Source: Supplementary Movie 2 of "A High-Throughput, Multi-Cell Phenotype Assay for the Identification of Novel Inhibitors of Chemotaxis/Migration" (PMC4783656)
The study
The authors use starvation-induced aggregation of the amoeba Dictyostelium discoideum to screen a library of small molecules, then test selected compounds in directed chemotaxis assays on Dictyostelium and human cells.

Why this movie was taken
It is a direct test of two library compounds, SB 525334 and PD 169316 (commonly used against TGFβ receptors and p38 MAPK, respectively), on developed Dictyostelium in an EZ-TAXIScan device. Cells were starved and pulsed with cAMP, with compound or DMSO added after the first hour and pulsing continued for four and a half hours, then placed in channels with a 0–0.1 µM cAMP gradient at room temperature. Greyscale transmitted-light view, no fluorescent marker. Six channels are stacked, labelled at the start, top to bottom: Control; SB525334 5, 20 and 85 µM; PD169316 8 and 85 µM. Frames are 15 s apart, for 30 min. No scale bar; the direction of the gradient on screen is not stated.

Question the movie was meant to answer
How do cells move in a cAMP gradient with each compound and dose, compared with control, in speed and direction?

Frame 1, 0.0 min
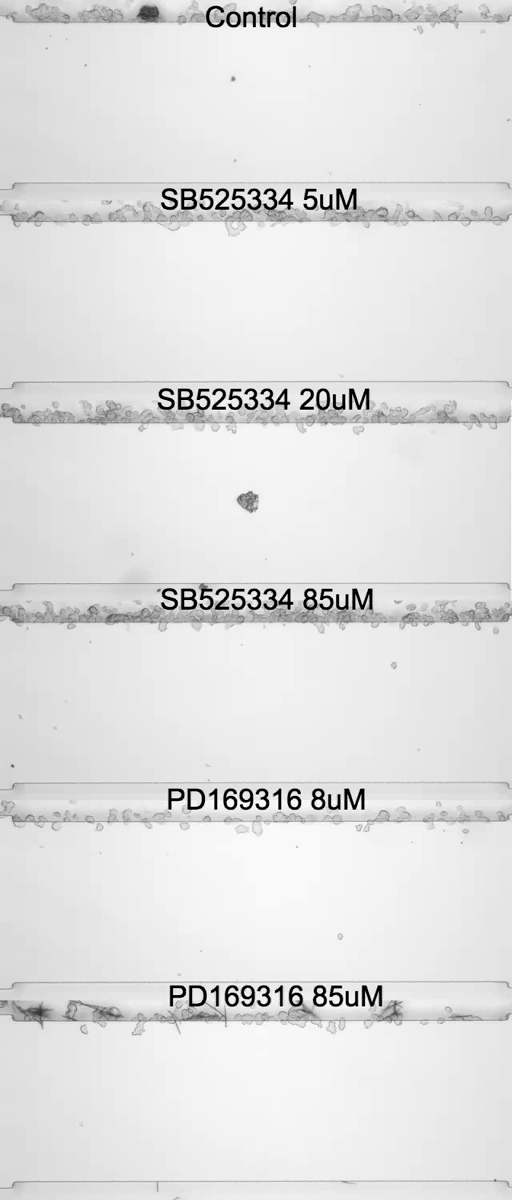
Each channel holds developed Dictyostelium amoebae that are about to be asked to read a cAMP gradient. From other work, starvation and cAMP pulsing induce the receptor cAR1 and its partner Gα2. Uneven receptor occupancy then biases Ras, PI3K and TORC2 signalling, so that Arp2/3-driven actin pushes out a front on the high-cAMP side while myosin II contracts the rear. Competent cells become elongated and travel persistently up the gradient. Dictyostelium has no animal-type TGFβ receptors or clear p38 orthologue, so any effect of these compounds probably comes through other kinases. Because they were present during pulsing, poor migration could reflect blocked development as well as impaired sensing or motility.

The cells are now at the starting line, crowded along the terrace edge in all six lanes with the open channels nearly empty of them. In every treated lane a few rounded or blunt-lobed cells already reach past the edge, too early to call directed. Few look elongated, so polarity cannot yet be ranked by dose. At 85 µM PD169316, dark needles lie among the cells, probably precipitated compound, so the dissolved dose may be lower than labelled. The dark cluster in the 20 µM SB525334 channel may be a clump of cells.

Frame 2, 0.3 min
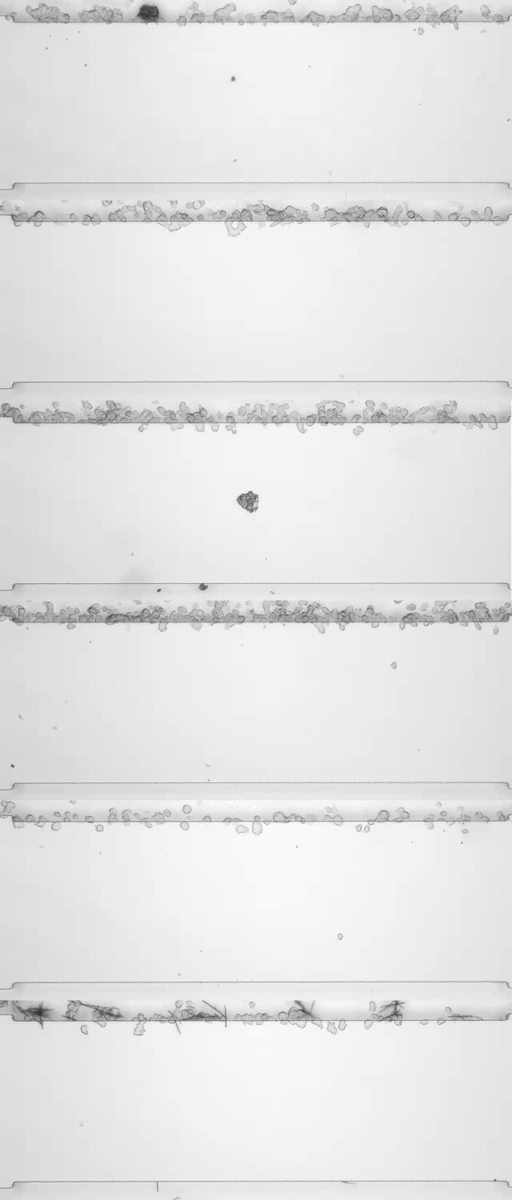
The amoebae have barely moved: in all six lanes they still crowd the terrace edge, and those already past it in the treated lanes keep nearly the same positions, with at most slight changes in outline. This says little about the drugs. In other work, cAMP triggers Ras activation and actin assembly within seconds, but developed cells crawl only about 10 µm per minute, so even a healthy cell would cover less than a body length in 15 s. Signalling may be under way unseen, and the gradient may still be settling.

With the labels gone, the SB525334 lanes, especially 85 µM, prove densely loaded with mostly rounded cells, while the 8 µM PD169316 lane is sparser. Later counts of emerging cells must allow for this. The clump in the 20 µM SB525334 channel is coarse and lobed; it could be cells stuck together or inert debris, and 15 s without movement cannot tell them apart.

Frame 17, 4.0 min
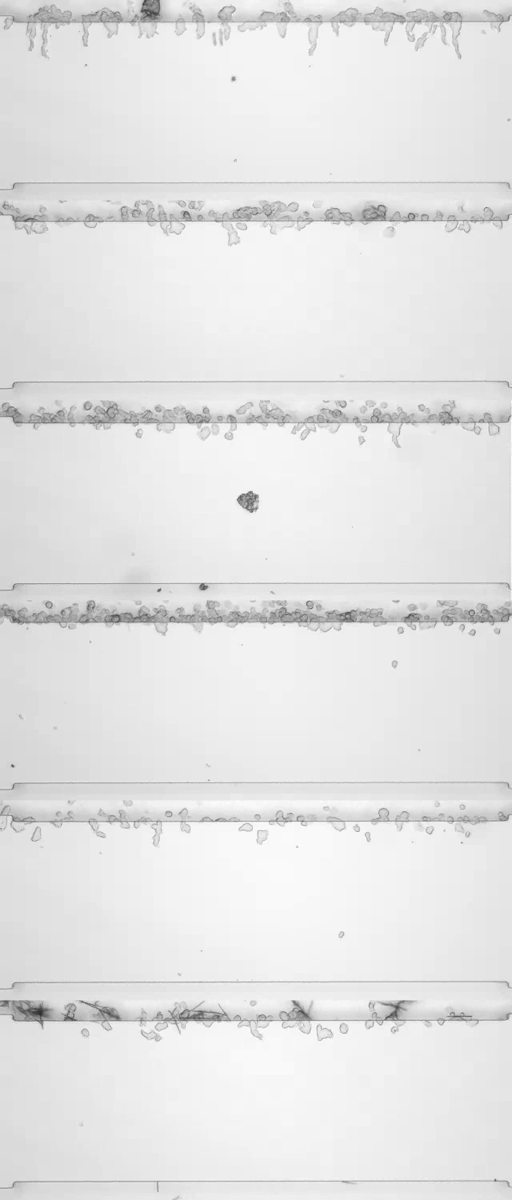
The control cells have now polarised and are climbing the gradient. They cross the terrace edge as slender, parallel processes at right angles to it, few at 1.5 min and many by 2.8 to 4 min. Their shared heading implies that cAMP is higher across the channel, with actin assembly probably confined to the leading end while myosin II holds in the flanks and rear. Some of the longest may be cells in file, an early hint of head-to-tail following.

Treated cells have fallen behind despite their head start. At 5 µM SB525334 they stay broad and near the edge; at 20 µM a rare cell elongates into the channel, while at 85 µM the dense crowd hardly emerges. PD169316 cells still remodel their outlines: at 8 µM a few lengthen forward, whereas at 85 µM they bend and spread with little advance. Protrusion therefore persists, so the deficit probably lies in polarity or its coupling to cAMP, perhaps through incomplete development.

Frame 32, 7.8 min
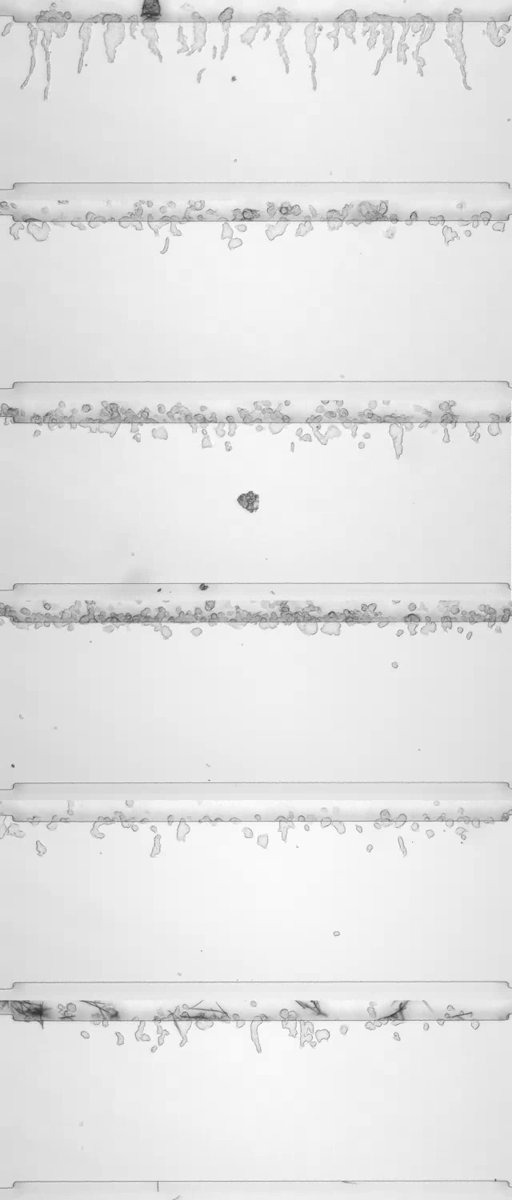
The control cells keep climbing persistently: their leading tips have roughly doubled their distance from the terrace edge, still on nearly parallel headings. Several projections are now much longer than one amoeba and reach back to the edge, strengthening the idea of cells following in file. In other work, aggregation-competent cells relay cAMP through adenylyl cyclase ACA, enriched at the rear (PMC5445419), while adhesion proteins help hold streams together, so this probably reflects good development as well as sensing.

SB525334 cells lag far behind. At 5 and 20 µM more bodies cross the edge, but only a few are slender; at 85 µM broad, blunt lobes bulge about one cell width past the edge. Their outlines keep changing, so actin-driven protrusion continues without clear polarity. The clump at 20 µM, by contrast, has not altered at all, so it is probably inert.

PD169316 cells are doing somewhat better than I suggested earlier. At 8 µM some become narrow and move off the edge, and at 85 µM one extends a long forward process while neighbours bunch together. Some cells can therefore still polarise, late and slowly, so impairment is partial. The needles persist and shift, so the effective 85 µM dose remains uncertain.

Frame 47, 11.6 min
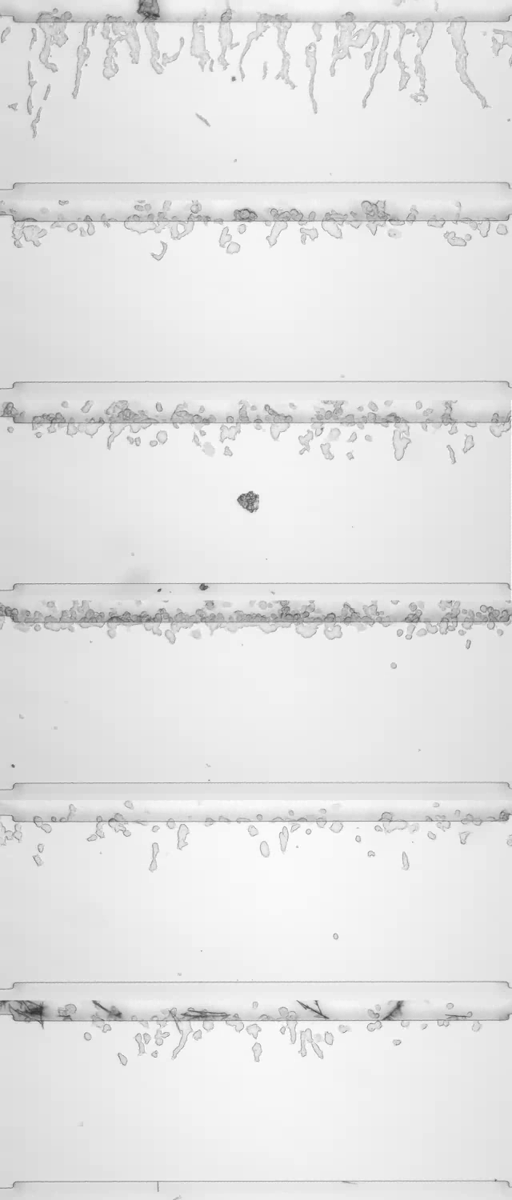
The control cells are still climbing, and some now leave their files. The longest projection at one side has broken into separate slender cells, supporting the view that it held several amoebae. In mid-channel, one amoeba travels alone ahead of its neighbouring files, though not ahead of the outermost cells. It stays elongated and covers about a quarter of the channel in this interval, first straight up the gradient and then, from about 11 min, obliquely. The imposed gradient can thus guide a cell without a neighbour to follow, although relayed cAMP may still help the files.

In 8 µM PD169316, elongated cells take the same direction but cover only a fraction of that lone cell's distance, so speed seems more impaired than direction in these few. At 85 µM, the long forward cell draws in its rear and comes free of the edge as a shorter body, its tip hardly advancing. Rear retraction, normally driven by myosin II, thus still works; sustained front extension probably limits progress.

SB525334 cells make shorter gains. At 5 µM one slender cell bends into a hook with little advance, suggesting unstable polarity; a few more emerge at 20 µM. At 85 µM broad lobes now line almost the whole edge, so these cells do leave the terrace, but as a spreading front rather than as polarised individuals.

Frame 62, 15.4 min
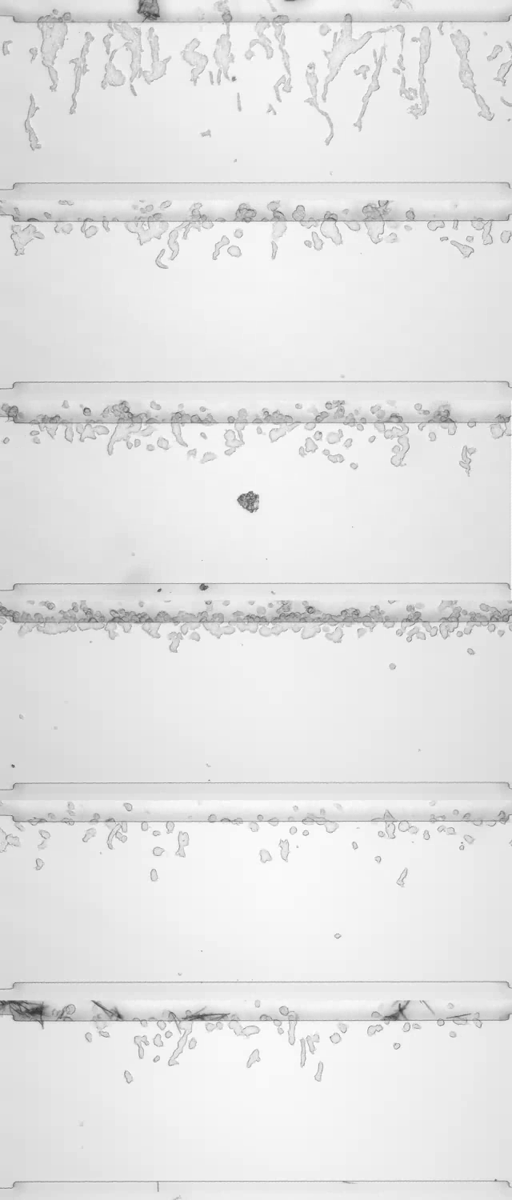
The control cells are climbing and organising into streams. At one side the separate slender cells rejoin into a nearly continuous file while moving forward. In mid-channel, neighbouring files remain joined at their trailing ends by a thin arch of cells that runs across the gradient, while their tips advance separately. Adhesion plus relayed cAMP would hold followers together in this way while the imposed gradient draws the fronts on. The lone leader, by contrast, shortens, puts out competing protrusions, turns crosswise and nearly stalls from about 13 min, so polarity can lapse even in an untreated cell.

PD169316 cells keep creeping forward. At 8 µM one slender cell advances, while others shorten and broaden, as if polarity lapses. At 85 µM a slender cell pulls ahead of its cluster almost as far as some control tips move, so my view that front extension limits progress there does not hold for every cell. The shifting needles may explain why the higher dose is not clearly worse.

SB525334 cells elongate only sporadically at 5 and 20 µM with small net gains. At 85 µM the broad cells form a nearly continuous shallow band beyond the edge, with one small group ahead of it; protrusion carries them out, but almost none becomes slender.

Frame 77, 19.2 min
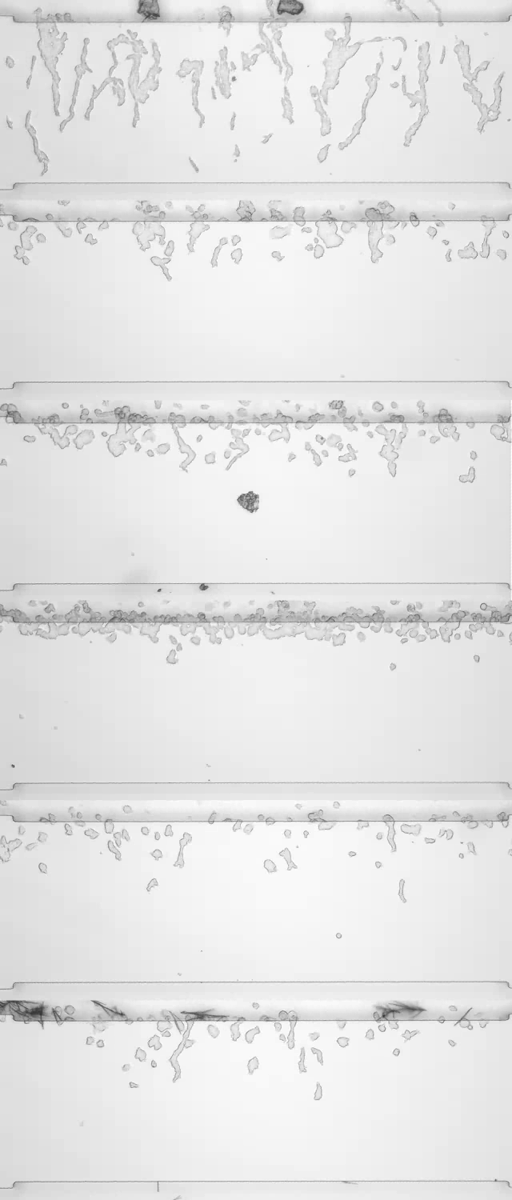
The control amoebae keep climbing as streams, and the lone leader has recovered. It narrows again and advances about two body lengths on the common heading, so its crosswise stall was a temporary loss of polarity and an amoeba away from the files can still follow the gradient. In mid-channel, a slender file joins the neighbouring broad stream at about 16.4 min, and two minutes later its tip cells separate again and become blunt, so cell contacts remain reversible.

In PD169316, the best cells advance at roughly half the lone leader's rate. At 85 µM the front cell broadens, bends, then regains a tapered shape as it moves forward, while the long process behind it, probably several cells in file, also extends. At 8 µM one slender cell inches ahead and another stretches with a narrow waist, its rear barely following. Front formation and gradient reading therefore survive in some cells, but polarity is probably unstable and rear retraction sometimes lags.

SB525334 cells elongate a little more at 5 and 20 µM, yet gain little distance and sometimes bend sideways. At 85 µM the band of broad cells deepens slowly, and the small group ahead of it creeps on.

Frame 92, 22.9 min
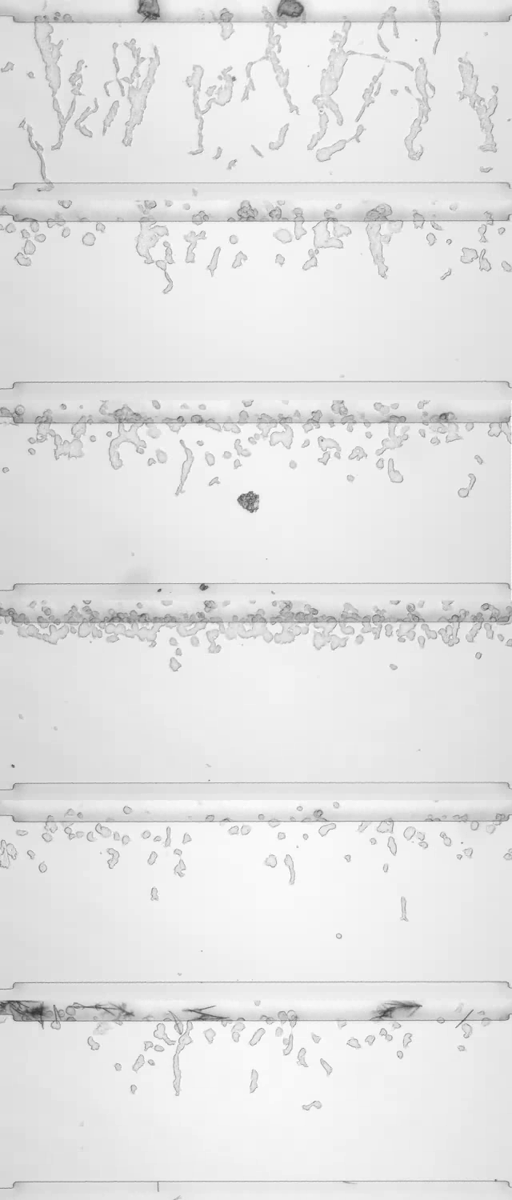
The fastest control amoebae have now completed the climb. The lone leader reaches the far terrace at about 20 min and crosses onto it, and the tip of the outermost file follows within about a minute, so at least some cells hold their heading right across the channel. Behind them, cells also respond to one another. The arch between mid-channel files loses its outer limb, and its freed slender cells swing across as a thin bridge that nearly touches another stream by 22.9 min. Because this runs across the imposed gradient, it probably reflects attraction to relayed cAMP plus adhesion, which can locally compete with the external cue. Fresh slender cells meanwhile enter from the starting terrace, so recruitment continues.

In 20 µM SB525334, a slender cell breaks free but veers obliquely toward a longer neighbour, then shortens; at 5 µM a chain extends only modestly. At 85 µM the band of broad cells keeps spreading, now about two cells deep in places, still without streams.

PD169316 cells still advance slowly. At 8 µM the leading cell straightens and gains about a body length. At 85 µM the front body turns crosswise, thins at its middle and nearly stalls, either losing polarity or being two cells pulled apart, while others behind inch forward.

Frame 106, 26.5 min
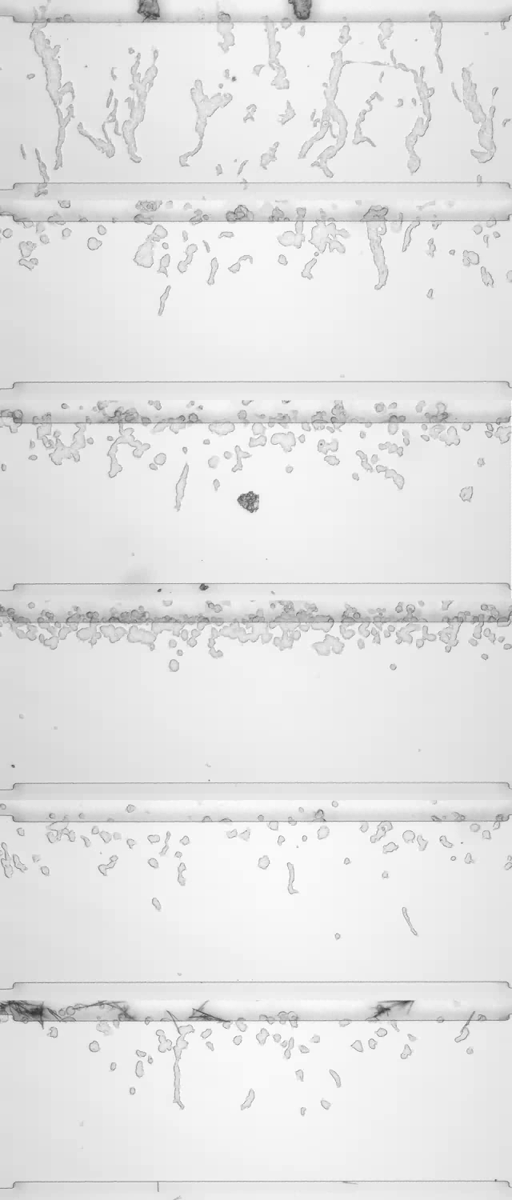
The control streams are still climbing, with most tips moving about a body length or more toward the far terrace, which more small cells have just reached. The sideways bridge joined the next stream at about 23.5 min and then drew nearly straight, as if under tension between streams that both advance; adhesion proteins probably hold its cells together. Slender newcomers from the starting terrace run into its outer half and follow it, a sign that it also attracts cells.

At 5 µM SB525334, a slender amoeba pulls out of its cluster, advancing about as far as the control tips as it works its rear free. Some cells at this dose can therefore polarise and read the gradient, only late. At 20 µM one slender file, too long for a single cell, gains ground while a leading pair draws together into a round body. At 85 µM the band of broad cells thickens further but sends out no slender leaders, consistent with the strongest loss of polarity at the highest dose.

At 8 µM PD169316 the leader veers obliquely but progresses. At 85 µM the long file and a slender cell inch forward. The crosswise front body parts through a thin waist into two blunt bodies, so it was probably two adhering cells, or one that divided, and not simply a cell losing polarity.

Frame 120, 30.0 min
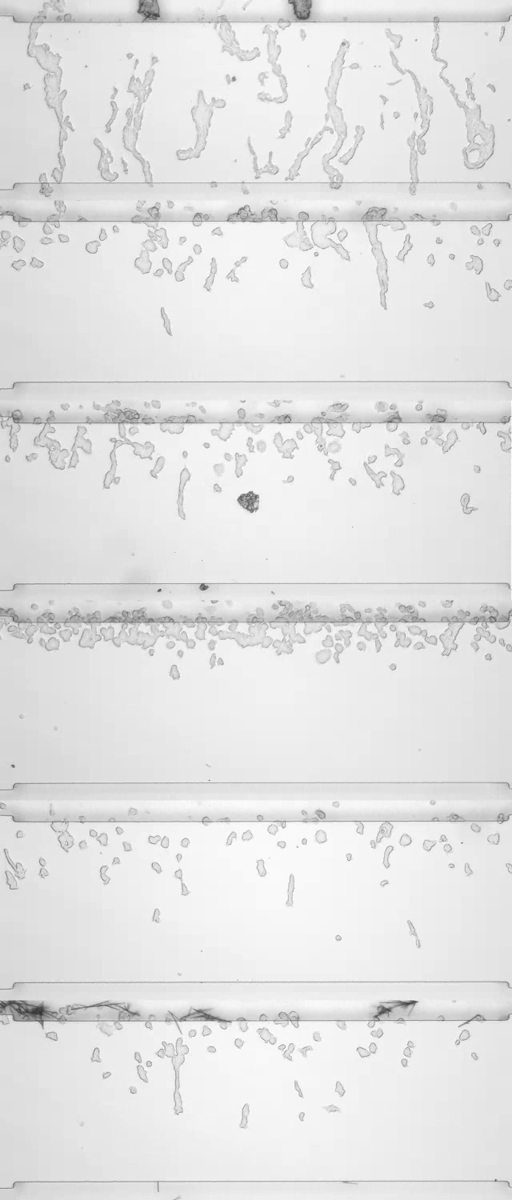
The control streams are finishing their climb: several tips reach or cross onto the far terrace, and some streams pull their trailing ends clear of the starting edge. The sideways bridge parts at around 27 min. Its outer half and the newcomers become a stream that follows the imposed gradient, while the inner stub shortens, so the link was reversible. One outer stream, which late cells join from behind, instead curls its tip back into a loop. In the same kind of device, wild-type streams can turn into swirling groups, whereas cells lacking ACA do not stream or clump (PMC3642071), so relayed cAMP probably outweighs the imposed gradient here.

At 5 µM SB525334, the lone leader briefly shortens and bends, then stretches and advances at about three-quarters of the lone control leader's average rate; the file also lengthens. At 20 µM the rounded pair elongates into a hook, while the slender file gains little. At 85 µM the broad cells end as a band about two to three cells deep, with a few bodies just ahead.

At both PD169316 doses, a few slender cells still creep the right way. Over 30 min, SB525334 thus limits advance most strongly at 85 µM, while PD169316 mainly slows progress. Responsive cells keep roughly the control heading, so impaired polarity or development seems likelier than lost gradient sensing, though the slow, unpolarised cells leave that untested.

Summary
Developed Dictyostelium reads cAMP through surface receptors. In other work, receptor bias places actin assembly at the front and myosin II at the rear, and cells relay cAMP to followers. All six populations begin crowded at the starting edge. By 4 min, control amoebae elongate and leave it on parallel headings. By 15.4 min they form files, some linked across their trailing ends; leaders reach the far terrace at about 20 to 21 min, followed by several stream tips by 30 min.

Most treated cells stay broad or rounded. In SB525334, a few polarise at 5 and 20 µM, mostly late, and the leaders cross nearly three-quarters and almost 60% of the channel. At 85 µM, the crowd spreads steadily from about 8 min into a shallow band of broad cells beyond the edge, but almost none become slender. In PD169316, scattered cells creep forward with intermittent polarity; by 30 min, leaders have crossed about four-fifths of the channel at 8 µM and two-thirds at 85 µM.

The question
The movie answers partly. Control cells are fastest and the most consistently directed (4.0, 15.4 and 22.9 min). Both compounds reduce net progress at every dose: by 30 min about two-thirds of the emerged control cell area lies beyond 40% of the channel, against roughly 10 to 20% in the other treated lanes and about 1% at 85 µM SB525334. That dose is the worst for advance, although its densely loaded cells do emerge. PD169316 slows most cells, but 85 µM is not clearly worse than 8 µM; the needles, probably precipitate, make its effective dose uncertain. Elongated treated cells mostly head the control way, with some bends and detours, so direction is partly preserved among movers. Slow, unpolarised cells cannot reveal whether sensing is lost. Unequal cell loading, single lanes and only a few tracked cells prevent firm ranking.

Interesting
First, control files stay linked by a sideways arch from about 11 min; it becomes a bridge to the next stream at about 23.5 min, attracts newcomers and parts at around 27 min. Another stream curls into a loop by 30 min. Relayed cAMP and adhesion may briefly compete with the imposed gradient. I am confident of the bridge and loop, moderately of the cause. In the same kind of device, wild-type streams can become swirling groups while ACA-null cells do not stream (PMC3642071); adhesion-deficient cells and a cAMP sensor would separate relay from adhesion here.

Second, treated cells respond unevenly: at 5 µM SB525334, one cell leaves its cluster late and then moves at about three-quarters of the lone control leader's average rate, while most neighbours lag. Development may be delayed in some cells rather than motility blocked in all. This is tentative. Image a cAR1 or csaA reporter, and compare compound present during pulsing with compound added only afterwards.

Third, at 85 µM SB525334, cells spread as a shallow band without forming streams. They may protrude without stable polarity, or simply be dispersing from the crowd. The pattern is clear; the cause is uncertain. Match densities, remove the gradient, and image actin, myosin II and Ras activity.

